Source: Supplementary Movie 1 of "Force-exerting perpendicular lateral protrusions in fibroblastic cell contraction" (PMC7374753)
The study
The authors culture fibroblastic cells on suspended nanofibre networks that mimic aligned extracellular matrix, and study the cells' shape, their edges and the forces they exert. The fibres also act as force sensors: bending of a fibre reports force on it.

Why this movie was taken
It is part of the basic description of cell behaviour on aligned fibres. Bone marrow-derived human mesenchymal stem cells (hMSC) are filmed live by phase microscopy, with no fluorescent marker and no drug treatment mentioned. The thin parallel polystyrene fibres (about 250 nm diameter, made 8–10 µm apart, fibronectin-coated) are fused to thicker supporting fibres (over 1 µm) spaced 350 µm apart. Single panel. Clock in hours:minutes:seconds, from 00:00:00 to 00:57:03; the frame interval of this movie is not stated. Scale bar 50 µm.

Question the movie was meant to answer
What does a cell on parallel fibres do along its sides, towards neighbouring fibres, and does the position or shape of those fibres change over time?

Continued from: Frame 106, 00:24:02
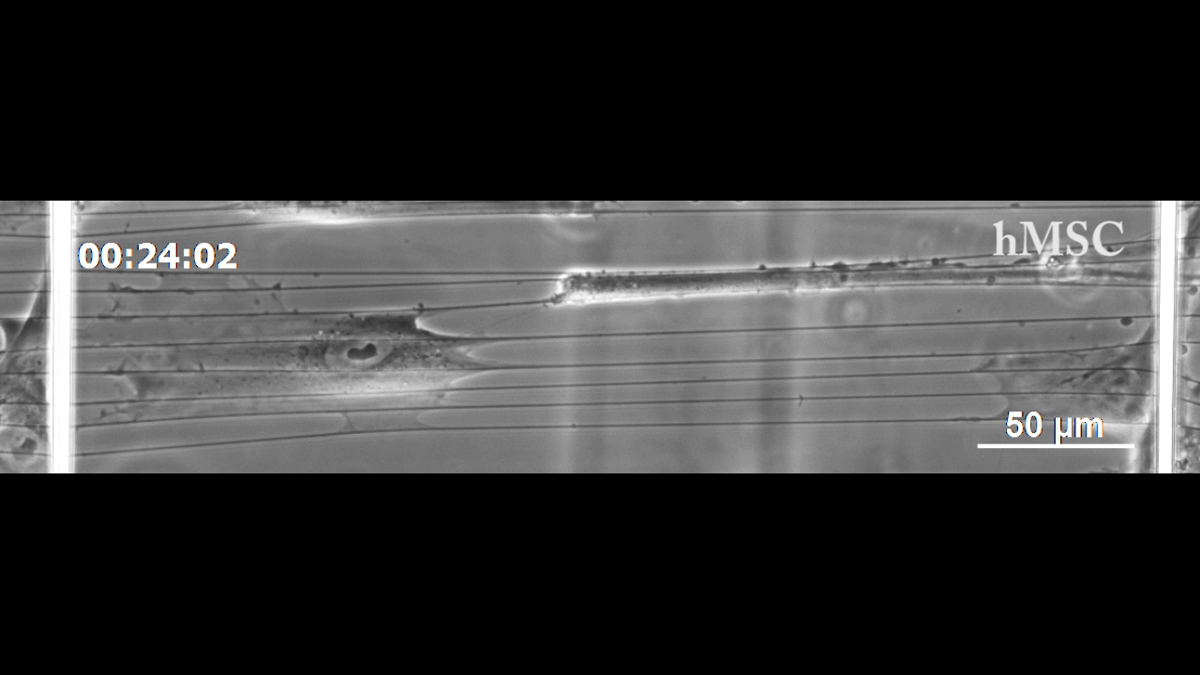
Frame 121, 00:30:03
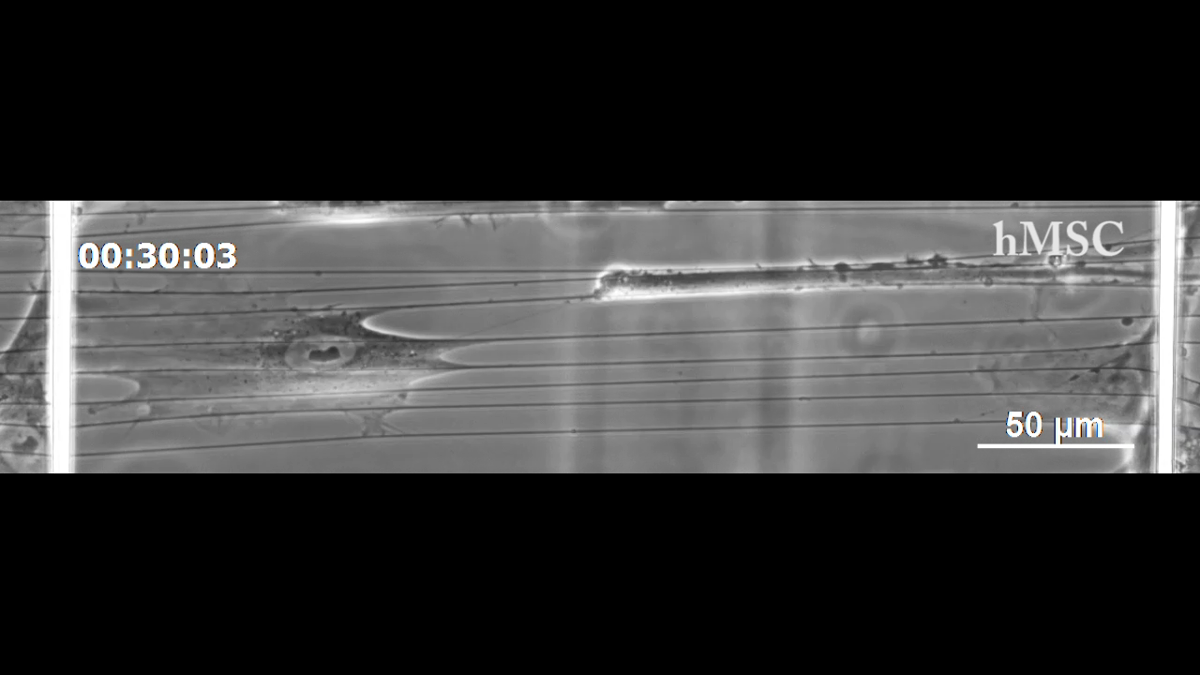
The cell is drawing its lateral sheet back as the body moves past, and the free fibre springs partly back as it does. The sheet narrows from about 25 µm to 7–9 µm, modestly by 00:27:03 and faster afterwards, with the trailing border moving most. The remnant is a pinched band with dark, uneven folds that still joins both fibres. The free fibre's bend eases from about 3.8 to 3.2 and then 2.4 µm, and its deepest point moves forward with the shrinking sheet, while the gap reopens to about 9 µm. Probably the outer adhesions slid or released, leaving fewer attachments to hold the fibre in.

The nucleus advances about 12 µm. The uppermost rear edge retracts some 18 µm, mostly in the first three minutes, suggesting adhesion release. At the front, a ragged edge becomes a smooth curve and recedes about 5 µm after 00:27:03, while a rounded bare gap opens below it; contraction probably outweighs protrusion there.

The neighbour's rear retreats about 13 µm. The faint strand now appears to run from near its tip toward this cell's upper fibre, so either cell may have left it.

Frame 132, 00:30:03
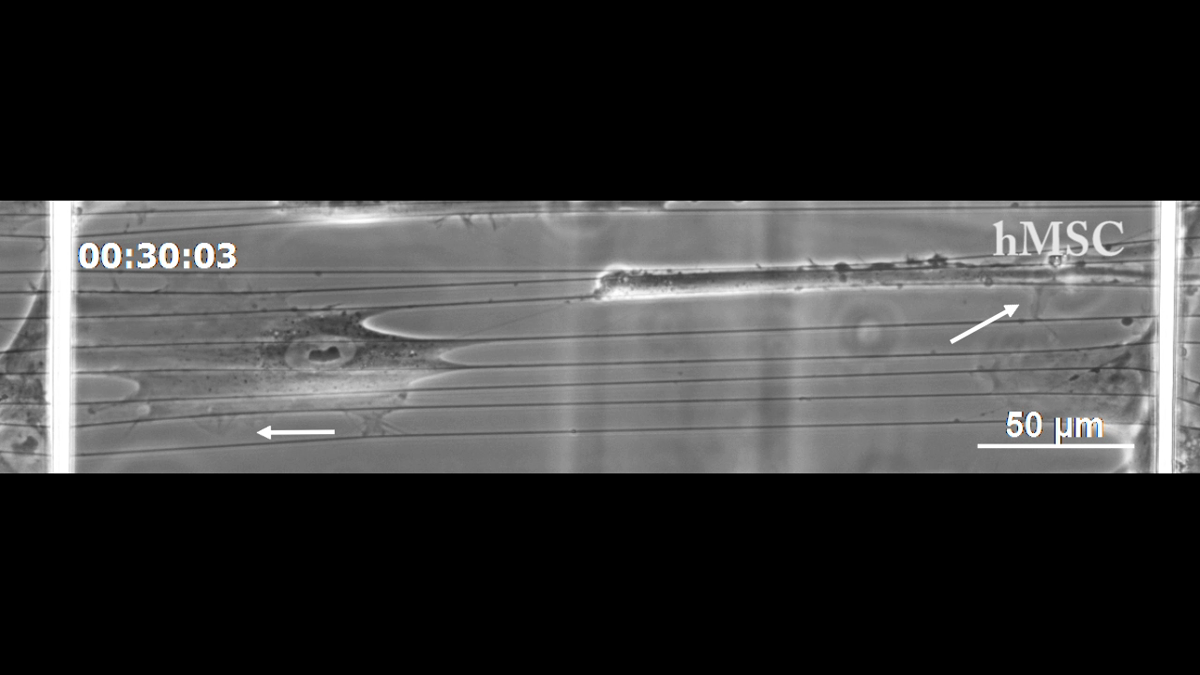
No biological time passes here: the clock stays at 00:30:03, and both cells and every fibre are unchanged. The authors are holding the movie on two lateral sites, so the stillness does not mean that either cell has paused.

The held view shows the migrating cell probing sideways again, nearer its front. A faint triangular flap hangs from the lower edge fibre roughly 45–50 µm ahead of the pinched old sheet. Its base is 10–15 µm wide, and its tip reaches more than halfway to the free fibre, with contact unresolved. Actin polymerisation probably builds it from the edge fibre, so new lateral attachments could form ahead as old ones withdraw.

The neighbour also extends a faint, nearly perpendicular thread toward the next fibre, far from its retracting rear, so side probing is shared by both cells. The free fibre below the migrating cell is still drawn in by more than 2 µm at the old sheet but has no separate kink beneath the new flap, and the fibre that the neighbour's thread approaches stays straight. Neither new contact is yet pulling measurably.

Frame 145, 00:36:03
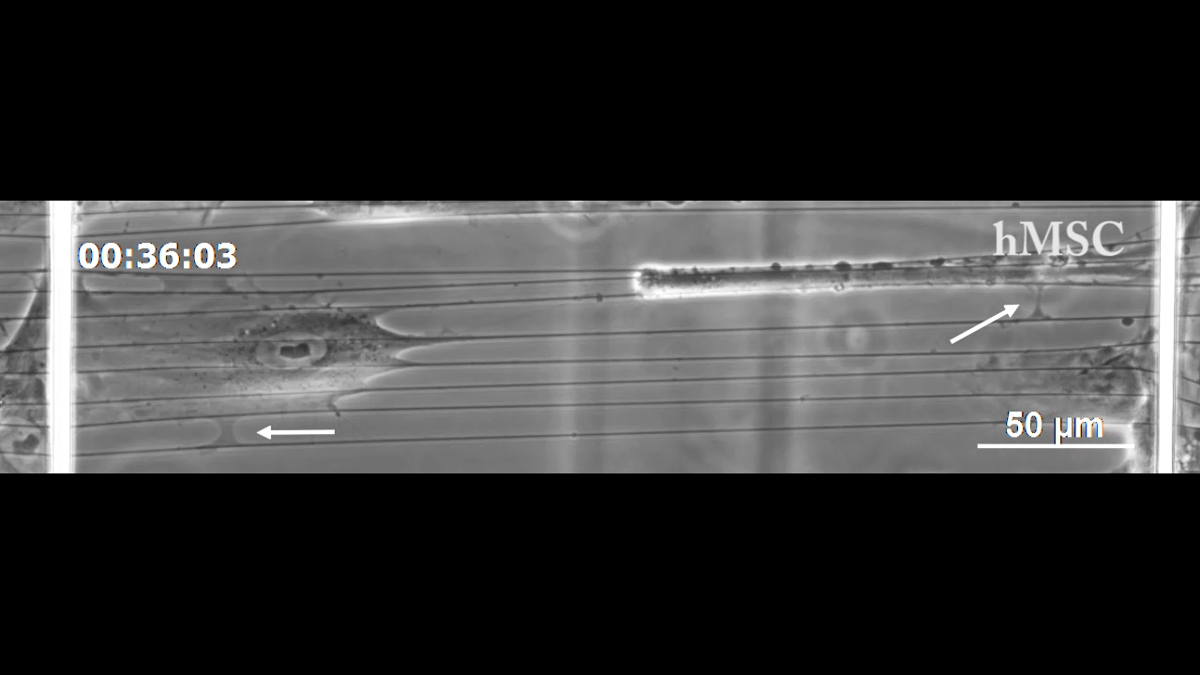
The migrating cell exchanges one lateral attachment for another, and the free fibre reports both events. By 00:33:03 the old pinched sheet had let go, leaving a dark stub with only faint threads below it. The free fibre there springs back almost straight, its bend falling from about 2.4 to under half a micrometre, and the edge fibre recoils nearly 1 µm the other way. That recoil on release shows that the old sheet had been pulling the two fibres together. Meanwhile the flap ahead had crossed the gap; its span, bounded by two inward-curving edges, widens from about 2 to 4–5 µm, and by 00:36:03 the free fibre bows about 1.2 µm toward the cell right there.

The nucleus advances about 9 µm and thin cytoplasm covers most of the rounded front gap. The middle and lower rear edges retract about 14 µm, mostly after 00:33:03, but the uppermost creeps backward about 4 µm. A thread spanned that notch at 00:33:03, and the edge then filled almost to it, suggesting local protrusion along a bridge.

The neighbour's lateral thread now reaches the next fibre with a flared foot, supporting attachment, while its rear retracts about 12 µm.

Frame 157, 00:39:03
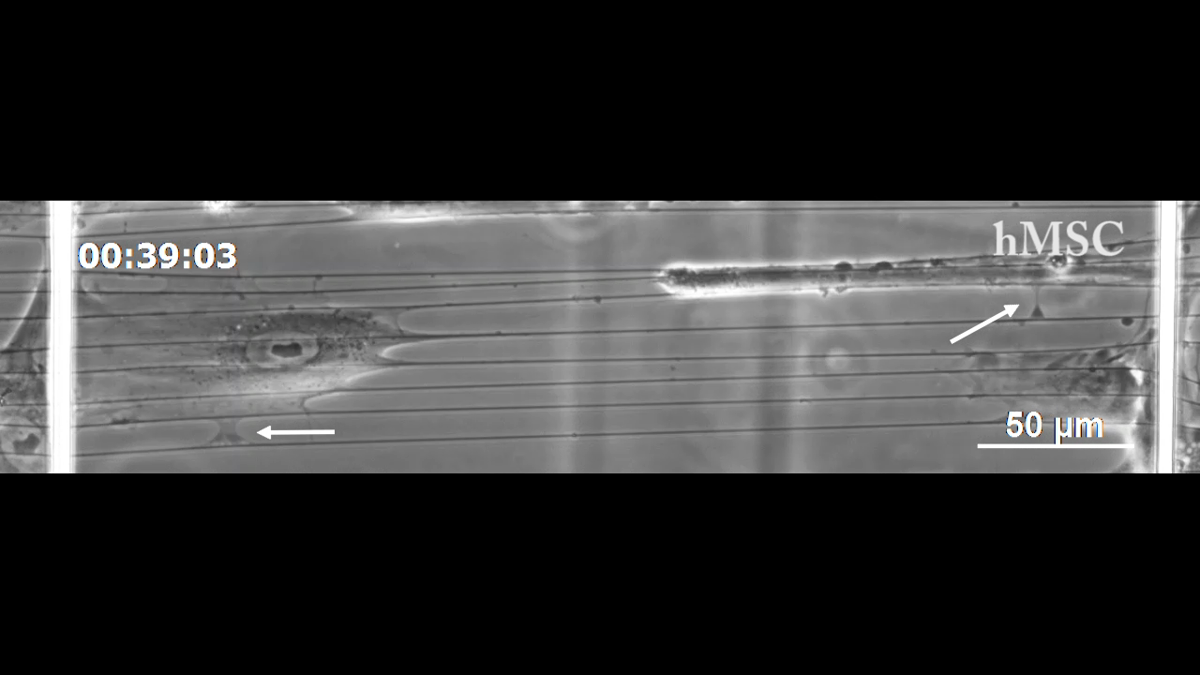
The migrating cell is sliding its body forward while keeping its newer lateral span. The nucleus advances about 3 µm, slower than in most earlier steps. The lowest rear edge withdraws roughly 10 µm and the middle one about 5 µm. The uppermost edge again creeps backward, by about 7 µm, which strengthens the case for local protrusion there rather than mere delayed release.

The front span stays about 5 µm wide, so its widening has stalled. Dark folds now cross it, perhaps ruffles or slack membrane gathering under contraction. It still joins both fibres and holds the free fibre about 1.1 µm toward the cell, practically unchanged, so this narrower span sustains a smaller bend than the broad sheet did.

The neighbour's lateral thread thins near the cell body while its foot becomes a compact dark triangle on the next fibre. Cytoplasm is probably collecting around a persistent adhesion, though the connecting thread may be weakening. The neighbour's rear retracts about 8 µm and its blunt end becomes tapered, consistent with adhesions releasing unevenly across its fibres.

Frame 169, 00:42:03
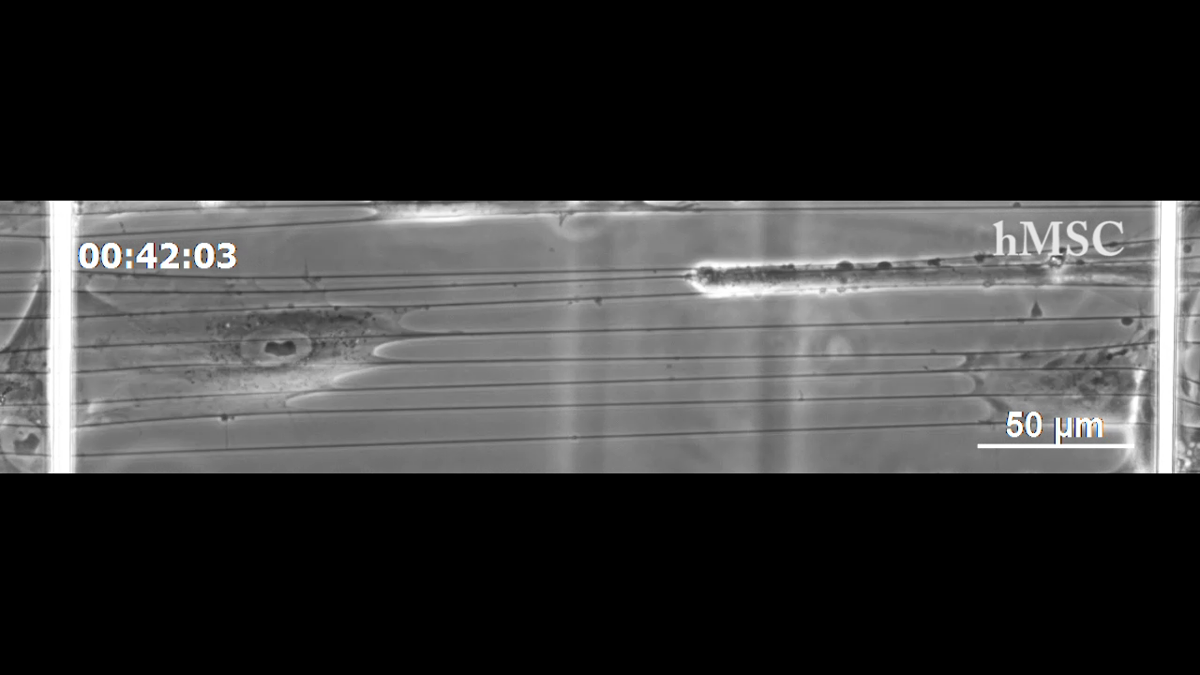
Both lateral bridges have come apart, so neither was lasting. The migrating cell's front span has collapsed to a compact dark nub on its edge fibre, probably cytoplasm drawn back, with two faint perpendicular threads still crossing the gap beneath it. The free fibre springs back by about 1 µm to an almost straight course, and the gap reopens by more than 1 µm. The contractile span had therefore been holding it, while the remaining threads carry no measurable pull. The neighbour's connecting thread is gone, but its dark triangular foot remains on the next fibre. Probably the thinned thread broke while the adhesion held, leaving a cell fragment behind.

The migrating cell's body advances slowly, its nucleus by about 2 µm. The lowest rear edge retracts about 6 µm and the middle one about 2 µm, while the uppermost has stopped creeping backward. The neighbour's rear withdraws roughly 10 µm and rounds up on its fibres.

Beside the far support, another cell now shows thin cytoplasm with inward-curving edges between fibres, suggesting that it has spread toward the open span.

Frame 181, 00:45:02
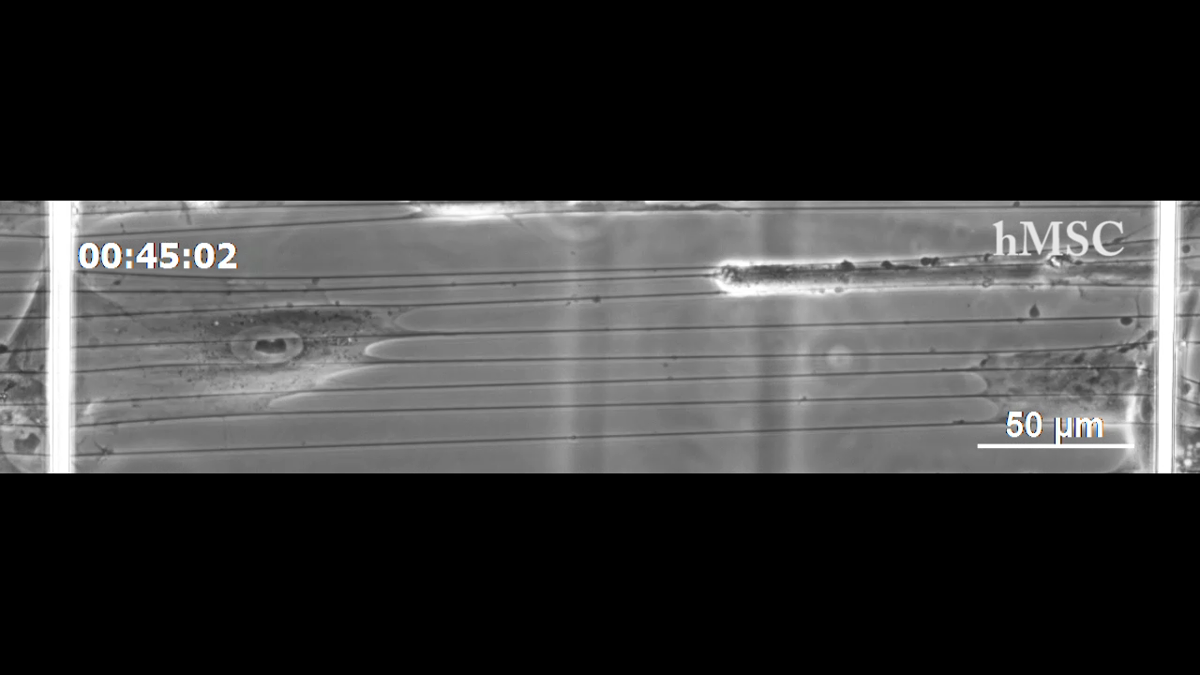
The migrating cell clears away most of what remained of its lateral span: the dark nub on its lower edge fibre is no longer distinct, so its cytoplasm has probably been reabsorbed into the flank. A fine perpendicular thread still crosses the gap there, so a tether outlasts the span. The free fibre it reaches, already straight, does not move further.

A small ragged structure now sits on that same free fibre, roughly 40 µm farther ahead near the support. It could be a new protrusion's foot or debris; no link to the cell is resolved.

The nucleus advances about 3 µm. The lowest rear edge retracts about 5 µm and the middle one 2–3 µm, while the uppermost barely moves, so adhesion release remains uneven.

The neighbour's rounded rear withdraws about 8 µm. Its detached foot stays in place, supporting a stranded fragment. The cell beside the far support draws its curved edges back several micrometres, reversing its spread.

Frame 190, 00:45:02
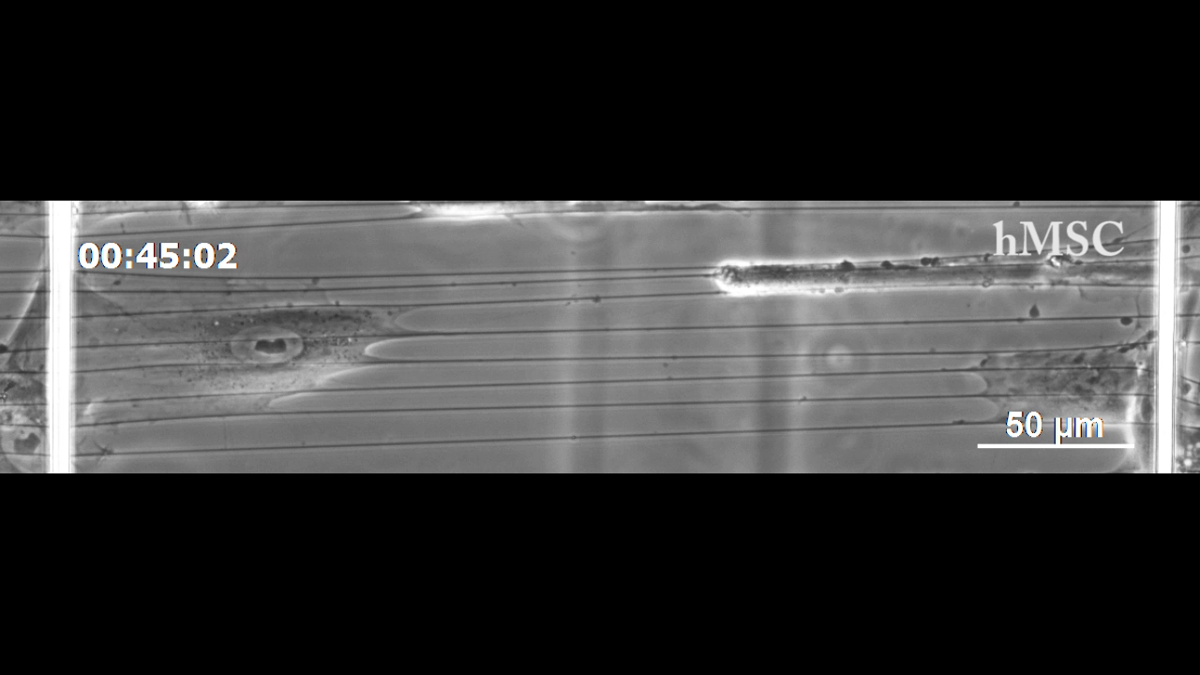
No biological time passes here: the clock stays at 00:45:02, and the cells and fibres are unchanged. The stillness says nothing about whether migration, rear retraction or side probing has paused.

The held view offers a useful comparison of force. The migrating cell's lower edge fibre slopes steeply from the support and flattens along the cell's flank, still bowed nearly 2 µm toward the body. The free fibre below runs straight again, having been drawn in while each side span held it and having sprung back when each let go. So the fibre bends elastically, and a standing bow marks the fibres the cell is gripping now, as expected if actomyosin pulls through current adhesions.

A faint perpendicular thread still crosses the gap where the front span stood. It is probably a thin membrane tether, so the cell has not separated completely, but a tether alone leaves the fibre unbent. The ragged structure nearer the support has several short spiky arms on the free fibre but no resolved link to the cell, leaving its origin open.

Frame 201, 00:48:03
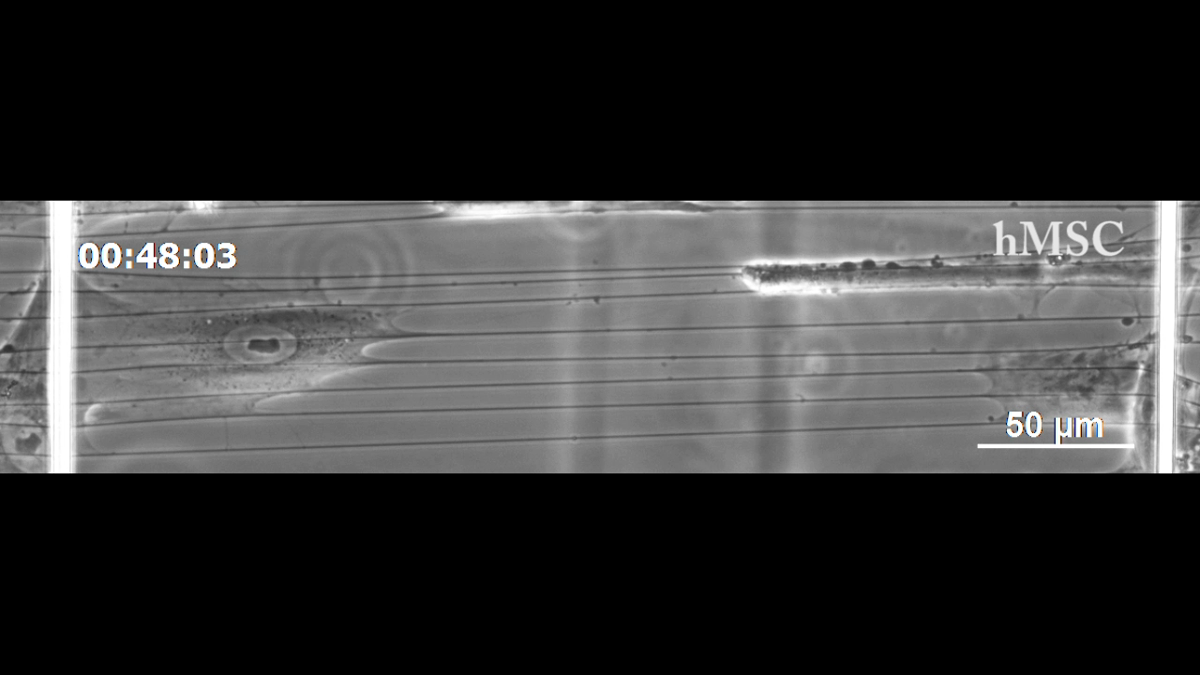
Both cells are engaging their side fibres again near the supports. In the gap below the migrating cell, the ragged structure is gone. A faint inward-curving border now joins the lower edge fibre to the free fibre, probably a thin sheet under tension, although it could come from a cell at the support. A fine perpendicular thread still crosses this gap farther back, supporting a persistent tether after the old span collapsed. The free fibre shows no clear bend.

The neighbour's dark triangular foot is no longer compact; curved borders now run from the flank to the next fibre. Cytoplasm may have spread along a remaining tether to that foot, so my stranded-fragment reading now looks doubtful.

The migrating cell's nucleus advances about 4 µm and its lowest rear edge retracts 6–7 µm, against 1–3 µm above. The neighbour's rear withdraws about 8 µm and becomes wedge-shaped, trailing on its upper fibres, consistent with adhesions there releasing later.

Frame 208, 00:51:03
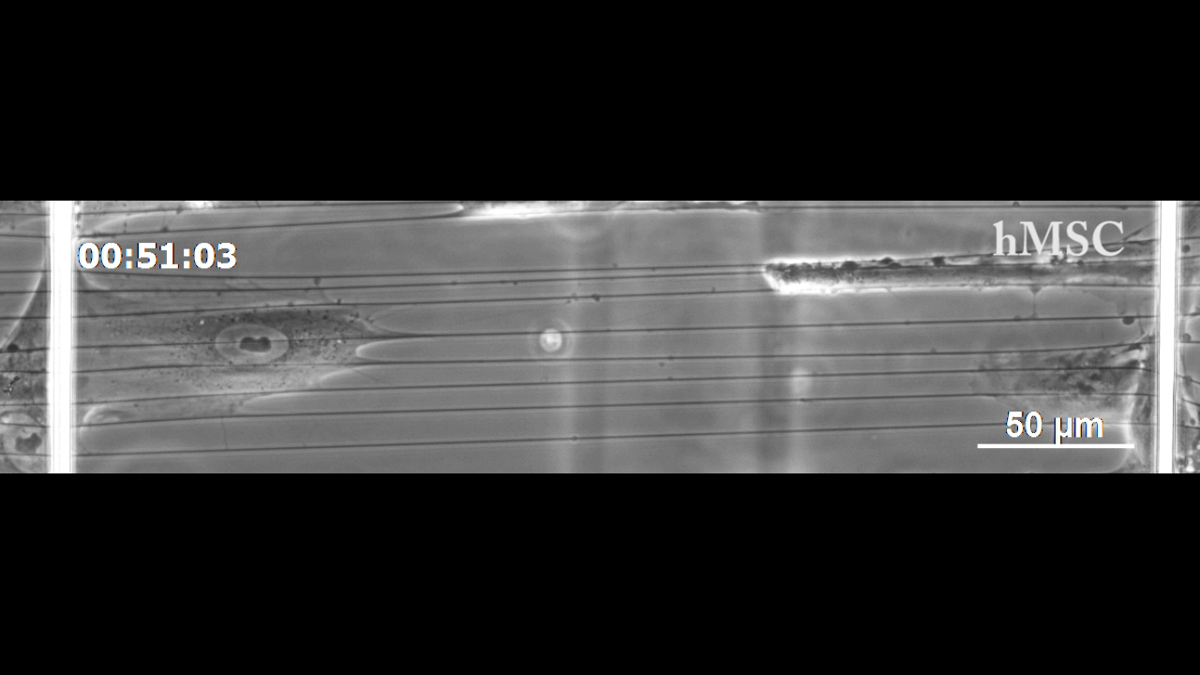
The cells keep exchanging side contacts while their bodies move apart. The neighbour's broad, curved flank span has narrowed to a fine, nearly perpendicular thread with a triangular base on its own flank, reaching toward the next fibre. Cytoplasm has probably drawn back along a remaining tether, which further weakens my stranded-fragment reading. Its rear retracts about 7 µm.

The migrating cell's nucleus advances about 3 µm. The uppermost rear edge now pulls in about 6 µm after barely moving, while the lowest retracts about 4 µm and the middle ones less, so adhesions seem to release in turn. A faint border and small dark nub appear between its upper flank and the fibres above, suggesting side spreading there, although a floating particle's rings obscured that spot earlier. The old thread below persists faintly, the border near the support is less distinct, and no free fibre visibly bends.

Beside the far support, the other cell's smooth edge becomes ragged and dark-patched, probably renewed ruffling.

